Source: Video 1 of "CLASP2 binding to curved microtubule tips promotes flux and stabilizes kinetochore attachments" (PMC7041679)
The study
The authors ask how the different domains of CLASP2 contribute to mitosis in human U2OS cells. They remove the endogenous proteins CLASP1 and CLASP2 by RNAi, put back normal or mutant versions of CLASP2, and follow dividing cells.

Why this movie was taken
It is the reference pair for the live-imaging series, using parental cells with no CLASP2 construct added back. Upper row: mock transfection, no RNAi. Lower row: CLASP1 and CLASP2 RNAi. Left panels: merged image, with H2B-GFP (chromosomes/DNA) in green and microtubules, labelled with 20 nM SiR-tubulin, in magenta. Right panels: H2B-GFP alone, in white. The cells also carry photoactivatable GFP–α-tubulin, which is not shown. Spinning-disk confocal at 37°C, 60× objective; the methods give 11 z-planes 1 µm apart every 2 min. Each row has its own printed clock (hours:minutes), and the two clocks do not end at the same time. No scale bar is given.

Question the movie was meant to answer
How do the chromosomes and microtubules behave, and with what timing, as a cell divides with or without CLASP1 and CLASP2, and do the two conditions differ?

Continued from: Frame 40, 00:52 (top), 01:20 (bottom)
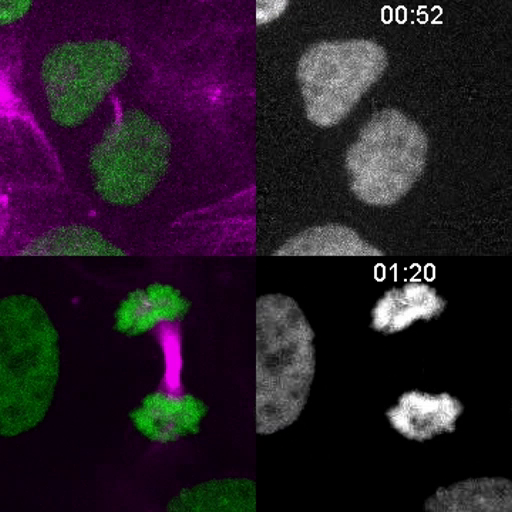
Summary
Dividing cells must attach every chromosome to both spindle poles before separase cuts cohesin. From other work, CLASPs stabilise kinetochore microtubule plus ends and support tubulin addition there [PMC4265759]. The control breaks down its nuclear envelope at 00:02–00:04, forms a bipolar spindle by 00:08 and an aligned plate by 00:14–00:16. It enters anaphase at 00:18–00:20, bundles its central spindle by 00:26, then reforms smooth nuclei still joined by a tubulin bridge at 00:52.

The CLASP-depleted cell separates its centrosomes by 00:02, but they lie close together again as its envelope breaks down at 00:06–00:08; it resolves two poles by 00:14. Its spindle stays rounder and about a tenth shorter than the control's. From 00:18 to 01:06 it rotates in bouts while the plate repeatedly narrows and loosens and chromosomes leave and rejoin it. This probably reflects unstable attachments that keep checkpoint signalling active. Anaphase begins only at 01:08–01:10, from a plate no tighter than several earlier ones. The chromatids then separate, the spindle elongates, and a compact midzone bundle forms by 01:20, with chromatin still condensed.

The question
The two cells clearly differ. Envelope breakdown to anaphase takes 14–18 minutes in the control and 60–64 in the depleted cell. The depleted cell also has a rounder spindle (length about 1.3 times width, against 1.7), larger rotations and poorly maintained alignment (00:20, 00:36, 00:56), whereas the control's plate is compact by 00:18. Initial bipolarity and bulk congression lag by only about 4 minutes, and events after anaphase onset keep nearly normal timing (control 00:20–00:26, depleted 01:10–01:20).

The movie answers the question clearly for this pair, but only partly for CLASPs in general. It has one cell per condition, no rescue, no measure of depletion, no scale bar and no checkpoint marker. The companion movie with normal CLASP2 restored reaches anaphase about 24–30 minutes after breakdown, so part of the gap may be cell-to-cell variation, but not most of it. The control's clock stops at 00:52.

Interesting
1. The depleted spindle swings in bouts (00:34–00:44, 00:52–00:56), one way and then back, with plate and tubulin arcs turning together. CLASP1 is reported to help hold spindle position at the cortex [PMC5566832], so anchoring may be loose, or a rounder spindle may simply turn more easily. The swings are clear, the cause is not; the control also rotated by about 35° over 6 minutes. Tracking poles in 3D with and without dynein–NuMA inhibition would test this.

2. The plate becomes as narrow as the control's (00:34, 01:02) without triggering anaphase, and some projecting arms are drawn in within minutes while others persist (00:56–01:06). One or a few unstable kinetochores may prolong the delay. I am moderately sure, since tilt could mislead and the rescued cell also kept arms projecting for several minutes. Kinetochore tracking with Mad1 imaging would test it.

3. Anaphase elongation and midzone bundling look nearly normal despite the long delay. The spindle also shortens far less than the roughly 40% reported after CLASP1/2 co-depletion in spindles rebuilt from monopoles [PMC4265759]. These steps may need less CLASP, or residual protein may suffice. Confidence is low to moderate from one cell. Acute degradation of CLASP at anaphase onset, with measured elongation rates, would separate these.

